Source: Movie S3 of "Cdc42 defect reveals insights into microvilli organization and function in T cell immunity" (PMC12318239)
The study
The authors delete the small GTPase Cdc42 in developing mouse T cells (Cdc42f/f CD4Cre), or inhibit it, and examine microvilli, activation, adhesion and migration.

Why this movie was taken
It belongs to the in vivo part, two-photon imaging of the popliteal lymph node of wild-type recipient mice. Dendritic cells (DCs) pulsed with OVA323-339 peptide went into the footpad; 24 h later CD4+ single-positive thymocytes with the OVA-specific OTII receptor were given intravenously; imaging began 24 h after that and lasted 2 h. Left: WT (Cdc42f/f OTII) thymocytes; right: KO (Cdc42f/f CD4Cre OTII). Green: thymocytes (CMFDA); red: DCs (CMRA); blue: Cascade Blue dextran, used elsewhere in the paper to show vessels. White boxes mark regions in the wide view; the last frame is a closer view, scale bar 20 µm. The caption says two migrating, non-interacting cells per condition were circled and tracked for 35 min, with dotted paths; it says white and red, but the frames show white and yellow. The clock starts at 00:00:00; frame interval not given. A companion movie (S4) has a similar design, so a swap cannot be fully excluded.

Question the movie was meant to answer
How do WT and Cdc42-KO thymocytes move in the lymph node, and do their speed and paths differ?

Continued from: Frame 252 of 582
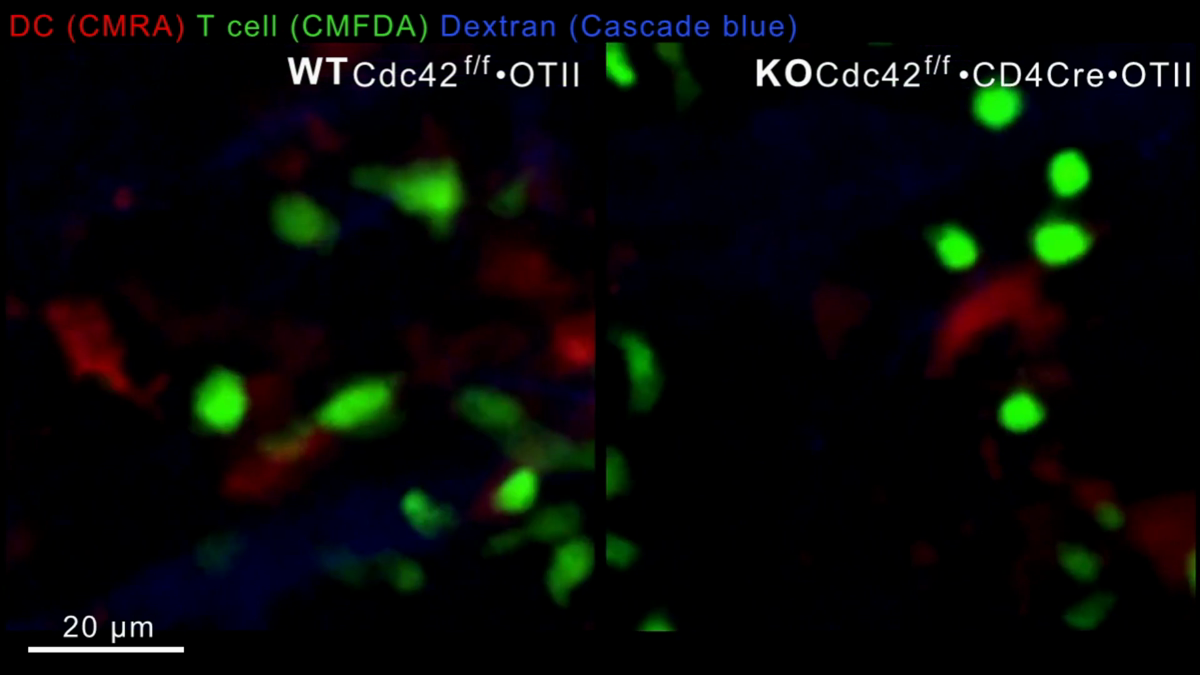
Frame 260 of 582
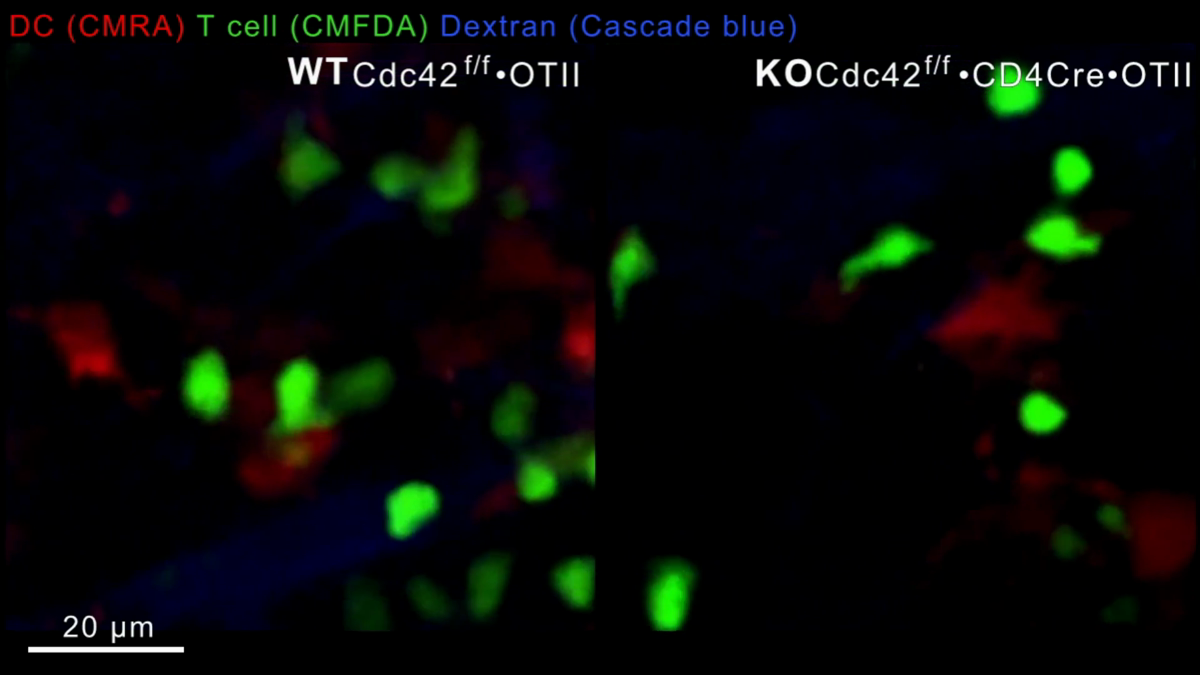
The Cdc42-deficient thymocyte that came off the dendritic cell is now crawling away, so a contact of several minutes has not left it arrested. It stretches from round to about 12 µm long, extends a thin process ahead and moves about 9 µm. A KO cell across the open space, probably the tailed crawler, moves steadily about 14 µm with a taper behind, roughly 5 µm/min. These shapes fit actin-driven protrusion and myosin contraction at the rear, probably sustained by Rac. A bright KO thymocyte also crawls into view where the second tracked cell was due, and is probably that cell. Three KO cells around the dendritic cell shift 3 µm or less as it changes from an arch to a pointed, spread shape.

A bright WT thymocyte slides along its dendritic cell, extends a new protrusion sideways and swings upright, about 8 µm away, so it moves while still apposed. It is one of the tracked WT cells, so neither genotype's tracked pair is free of dendritic-cell contact. Its move uncovers a dimmer cell, so the elongation I described earlier was probably partly overlap. Another WT cell moves about 7 µm. KO movers keep pace here, though the sample is too small to compare speeds.

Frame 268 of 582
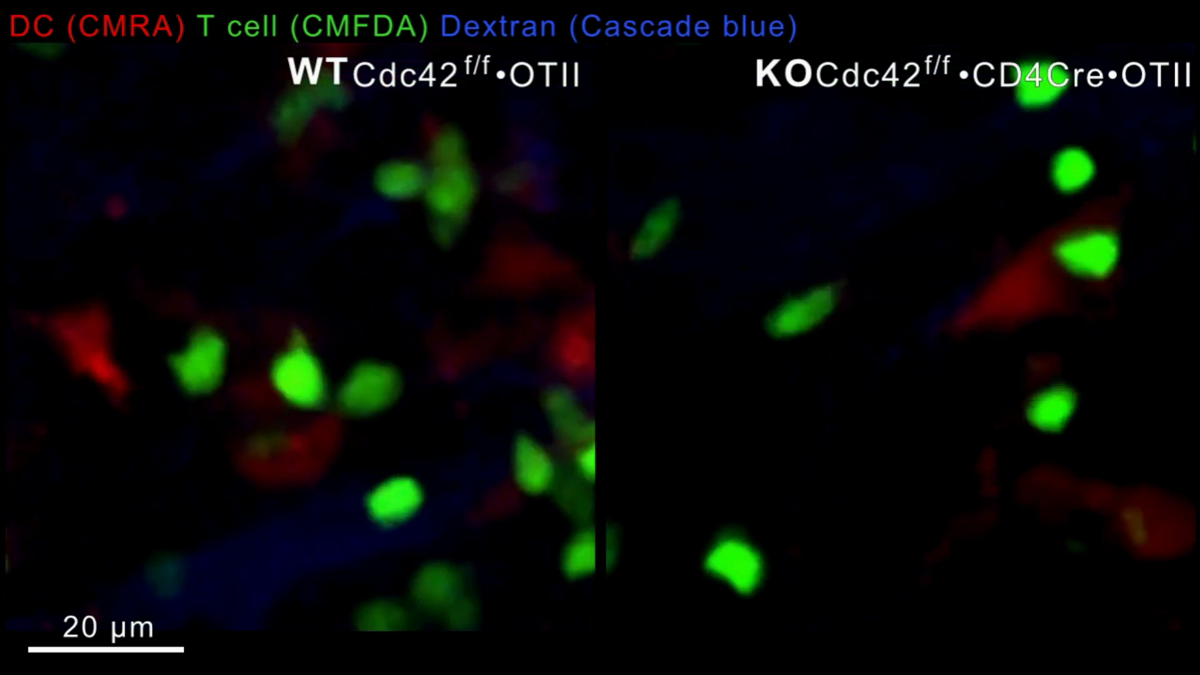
Cdc42-deficient thymocytes are sustaining directed crawling, not just making isolated lunges. The cell that left the dendritic cell keeps its heading for another 13 µm or so. It stretches to about 15 µm, then draws up its rear, as expected if protrusion and myosin-driven contraction remain coordinated. It also dims, so it may be moving in depth and its true path could be longer. A bright KO cell below it turns sharply, forms two lobes joined by a waist, pulls in its tail and rounds, moving about 9 µm. The waist may mark squeezing through a stromal gap or a competing front.

The KO dendritic cell extends an arm to a thymocyte that shifts only about 4 µm, so the DC's own movement renews this contact. In the WT node, the bright thymocyte draws clear of its DC and puts out a thin process, yet moves about 2 µm. Most WT neighbours move little, although one dimming cell moves about 7 µm. Here the fastest visible movers are KO, which argues against an obligatory motility defect but does not compare populations.

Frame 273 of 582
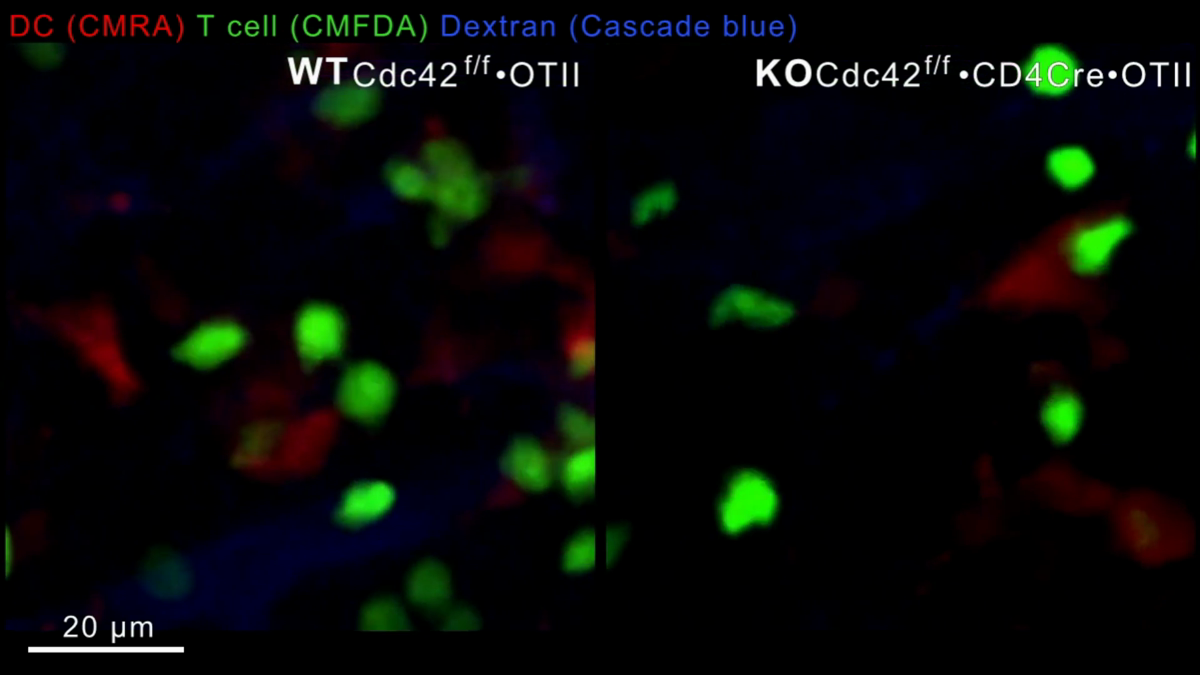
Cells of both genotypes now complete the same amoeboid step: protrude, move the body through, retract the rear. The bright KO thymocyte that had rounded pushes out a thin process about 8 µm long. Its bulk then passes into that process, leaving a knobbed tail that is drawn in as the cell rounds about 8 µm ahead. The bright WT thymocyte that drew clear of its dendritic cell does likewise: its thin process swells, takes up the cell body and leaves a short taper, for about 6 µm of advance. That process was therefore a leading protrusion. Actin probably drives the front and myosin squeezes the body and rear forward, with the nucleus perhaps causing the waist, so this cycle does not require Cdc42.

The KO cell that left its dendritic cell advances about 6 µm while bending into a crescent and then a hook, probably turning. Another KO thymocyte stays on the dendritic cell and sharpens into a wedge. Over this interval of less than 2 min the bright KO and WT cells average roughly 5 and 4 µm/min, so while completing a step the two genotypes differ little.

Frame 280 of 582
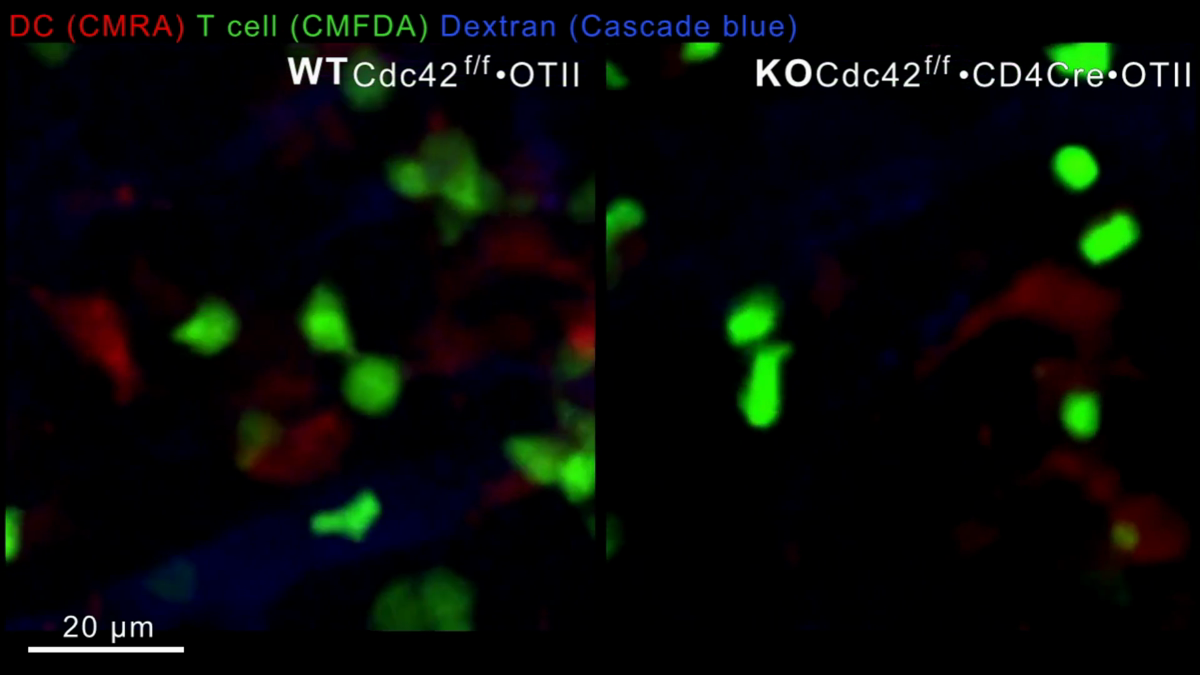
A Cdc42-deficient thymocyte makes its longest advance of this stretch, about 14 µm in a little over 2 min. The bright cell stretches toward a second KO thymocyte, slims to a rod and ends with its front bent sideways almost against that neighbour. The bend may mark steering around the cell or a stromal strand. Sustained actin protrusion with rear contraction would explain this advance, so Cdc42 loss still permits fast, persistent crawling, at roughly 6 µm/min. The neighbour, crescent-shaped before, rounds and brightens but barely moves; it has probably paused and come further into the imaged depth rather than completed a turn.

The KO dendritic cell pulls back into an arch, leaving a gap beside the wedge-shaped thymocyte, which becomes a short rod. The DC's withdrawal therefore does most of the separating.

A different bright WT thymocyte, lying over the likely vessel, moves only about 3 µm and becomes three-pronged, probably with competing fronts before it selects a direction. The WT cell that completed its step earlier now barely advances and extends a fine point to a rounded neighbour, a brief touch or a tail. Single cells still cannot rank the genotypes.

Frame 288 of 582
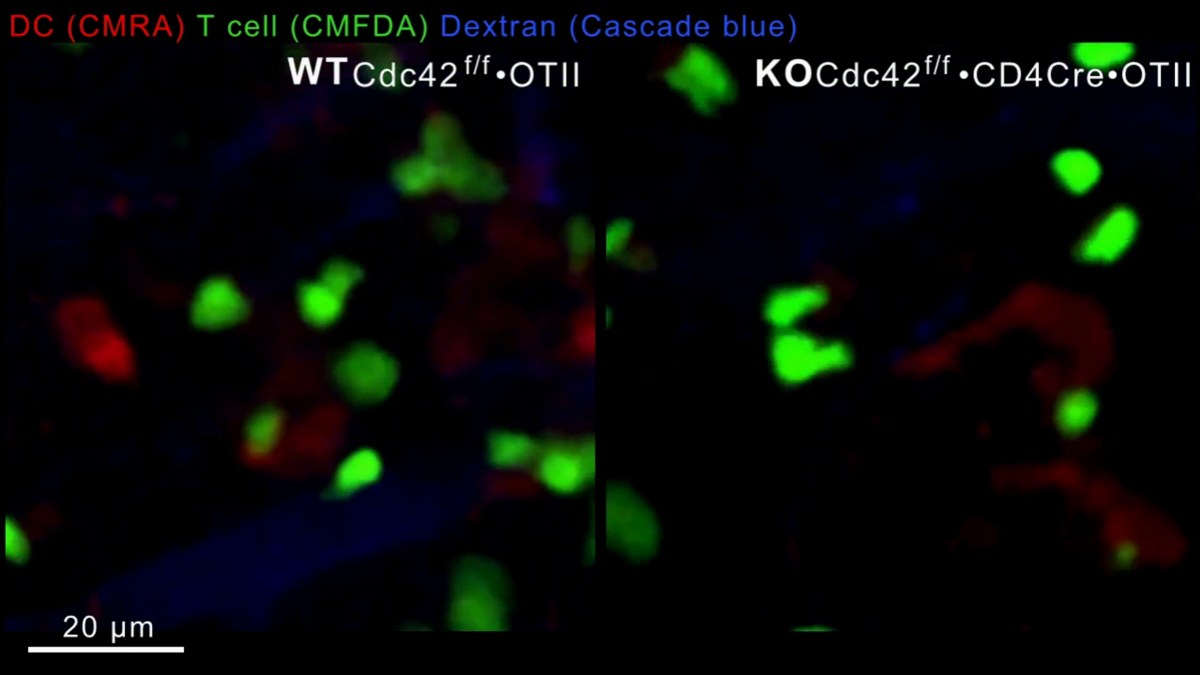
Thymocytes of both genotypes are choosing new fronts. The bright KO cell pulls in its bent tip and rounds, then pushes out a blunt process about 5 µm long at roughly a right angle to its previous path, shifting about 7 µm. Its KO neighbour, which had paused, forms a point on the same side and moves about 6 µm. Their matching turns could reflect a shared chemokine or stromal cue, or simply crowding. Either way, Cdc42-deficient cells can rebuild a front, probably through Rac-driven actin. Both now face the dendritic cell, whose arm reaches slightly toward them, but neither touches it.

The dendritic cell also hooks its other end down to the rod-shaped thymocyte, which barely moves, so the gap closes mainly through DC movement.

The three-pronged WT cell settles on one front, bends, then compacts with a short tail about 6 µm away, supporting competing fronts earlier. Another WT cell withdraws its fine point and extends a lobe away from its neighbour, so that touch was brief and the point probably a tail.

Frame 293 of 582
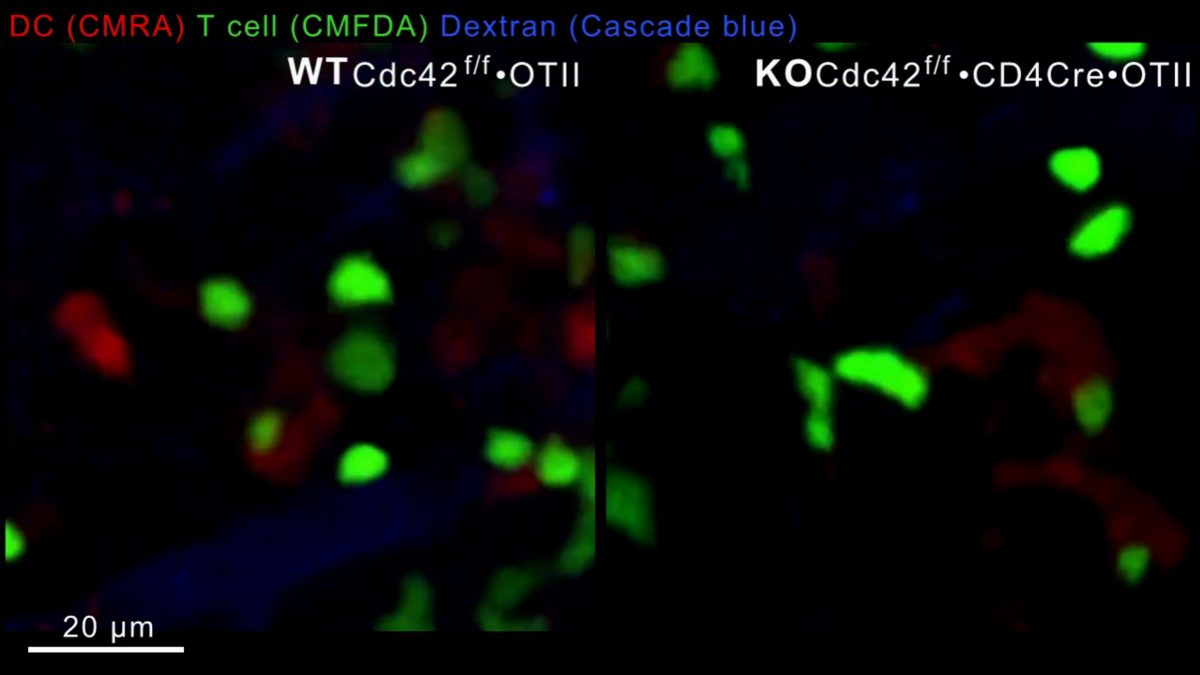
The Cdc42-deficient thymocytes turn their new fronts into travel, and one reaches the dendritic cell. The bright KO cell extends its blunt process, narrows at a waist, passes its bulk forward and pulls in its rear, advancing about 9 µm to lie against the dendritic arm. The arm barely extends, so this time the thymocyte does most of the closing. Antigen recognition may follow, but one touch cannot show it.

Its KO neighbour probably slips behind it into the vacated space, about 13 µm away, thinning into two lobes. It has abandoned its earlier point and the two paths diverge, which weakens my idea of a shared cue. The waists suggest a nucleus squeezing through tight gaps, helped by rear contraction. Another KO cell emerges from a neighbour farther away and becomes two-lobed as well.

In the WT node, one cell's lobe takes up its body, advancing about 5 µm, so that lobe was a leading front. The bright WT cell withdraws its tail and rounds almost in place.

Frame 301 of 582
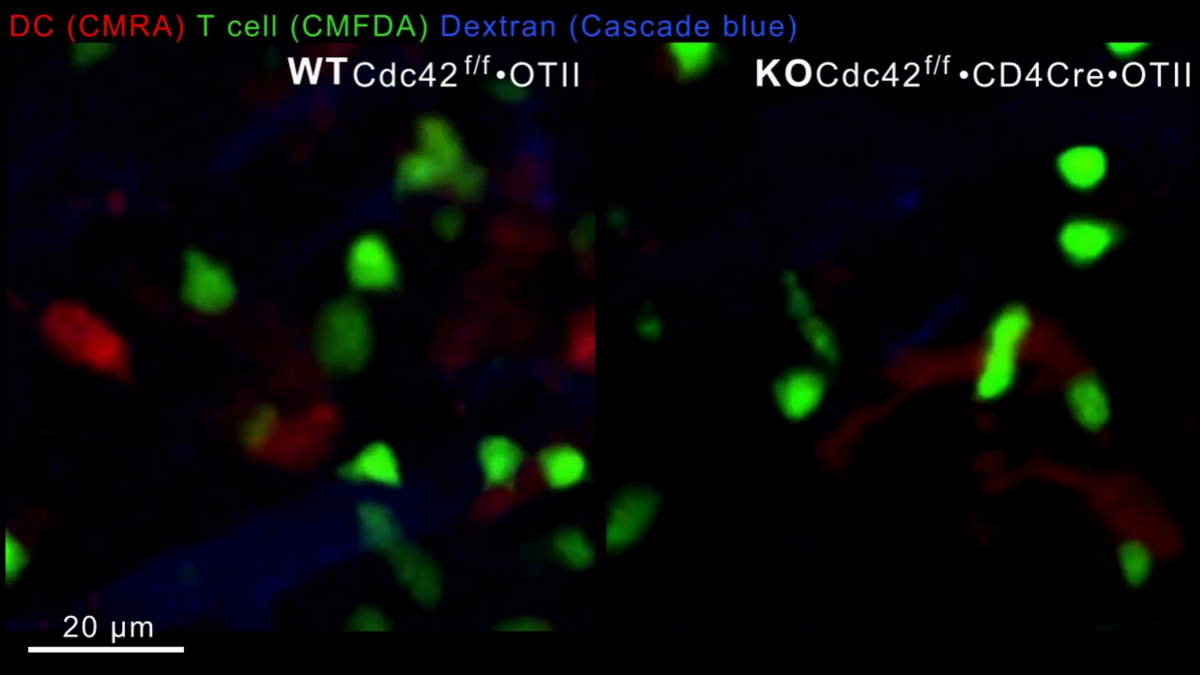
The bright Cdc42-deficient thymocyte scans the dendritic cell rather than stopping on it. It crawls along the underside of the DC arm, extends a small process from its upper front, then turns sharply into a rod about 12 µm long lying across the arm, about 16 µm from its start. Contact alone therefore does not arrest it, perhaps because receptor signalling is too weak or this thymocyte has regained motility, although it could be passing at another depth. Meanwhile the DC extends a curved branch into the space the thymocyte left, so it keeps probing too.

A dim KO thymocyte, probably one cell, travels about 24 µm in steady steps and becomes thin and beaded, as if threading a narrow path. The two-lobed KO cell draws itself together into a compact body with little advance.

In the WT node, a dim cell stretches to about 15 µm over the likely vessel, its front advancing about 10 µm toward the bright WT cell, which only becomes angular. The longest visible moves remain KO, but one or two cells cannot rank the genotypes.

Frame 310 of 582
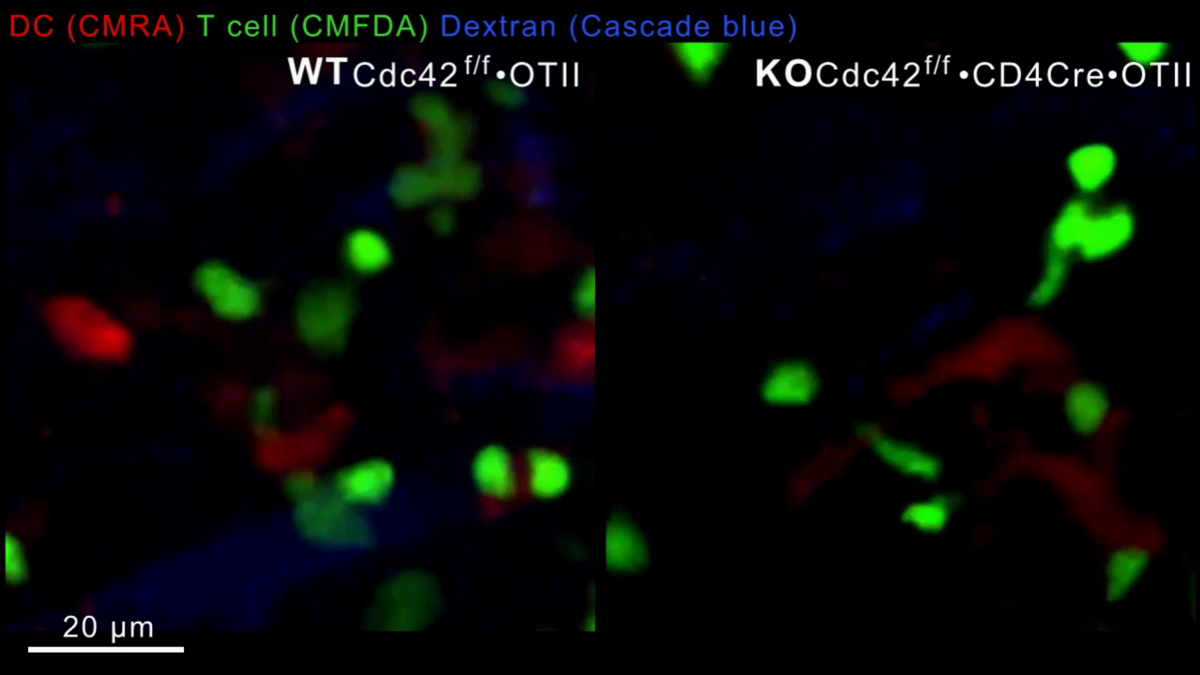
The bright Cdc42-deficient thymocyte completes its scan and leaves the dendritic cell, which makes a brief, non-arresting contact the likeliest reading. It shortens into a spindle, clears the upper side of the arm, then stretches toward the long-stationary KO pair. Its front ends about 16 µm away, against or over the lower cell, while a thin tail still trails toward the DC. Front and rear therefore stay coordinated, with myosin probably drawing in the tail. The DC thickens into a wedge as its thin branch separates, so it may also have helped release the cell.

The dim KO thymocyte squeezes past the compact one, crosses near the DC branch and becomes a rod about 20 µm further on; its compact neighbour barely moves. Another KO cell appears below the DC, probably rising from another depth.

In the WT node, the dim cell over the likely vessel draws in its rear, spreads and slides about 10 µm to lie beneath the bright cell, completing its step. Two WT cells remain on either side of a small DC, consistent with antigen-dependent retention.

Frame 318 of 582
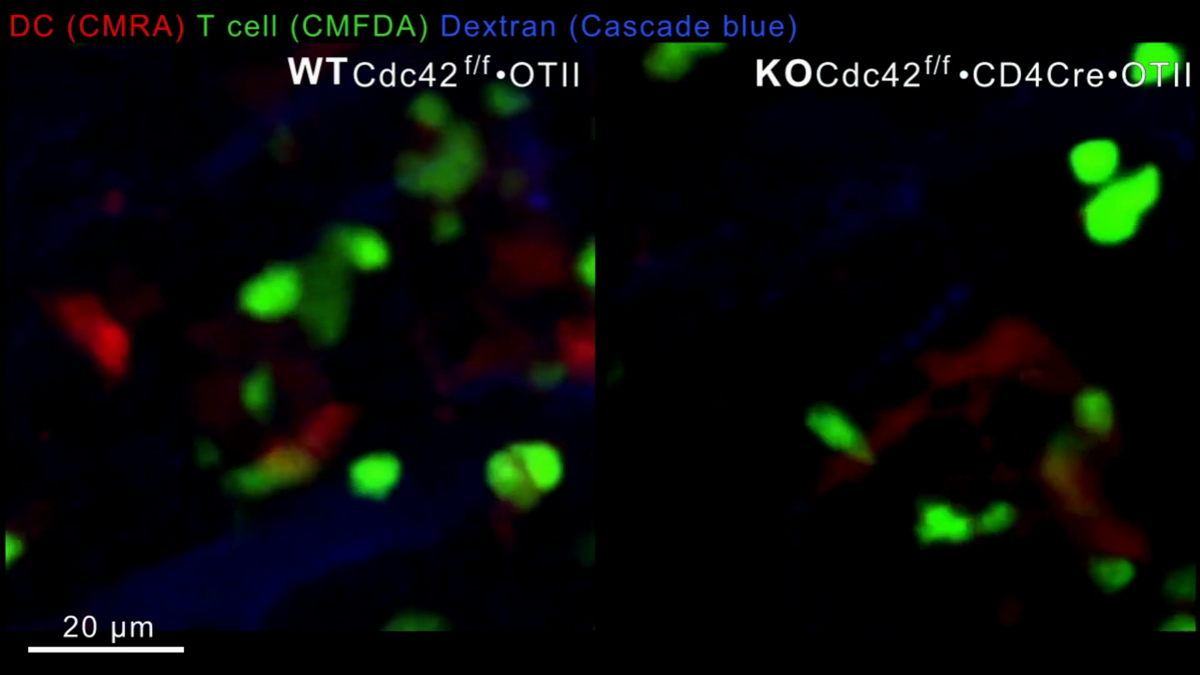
Dendritic cells (DCs) become the tracks for new encounters in both genotypes. In the KO node, a dim Cdc42-deficient thymocyte appears over the DC's lower limb and glides about 12 µm along it, so it probably crawls on the membrane without stopping, although it could be passing at another depth. The formerly compact KO cell beside the DC branch stretches into a spindle and advances about 8 µm until its pointed end meets the branch. That branch again joins the arm, so its earlier separation was probably a thin or out-of-plane link. The bright KO cell draws in its trailing tail, as expected of myosin, and overlaps the lower cell of the stationary pair. A blunt front then pushes out on the pair's far side, so it is probably sliding past rather than joining them. Two KO cells below the DC press together and reshape too closely to follow individually.

In the WT node, a dim cell probably leaves the likely vessel for the underside of a DC. The two WT cells flanking a small DC close around it, strengthening the case for antigen-dependent retention. Another advances about 5 µm against a neighbour. Neither genotype is clearly faster.

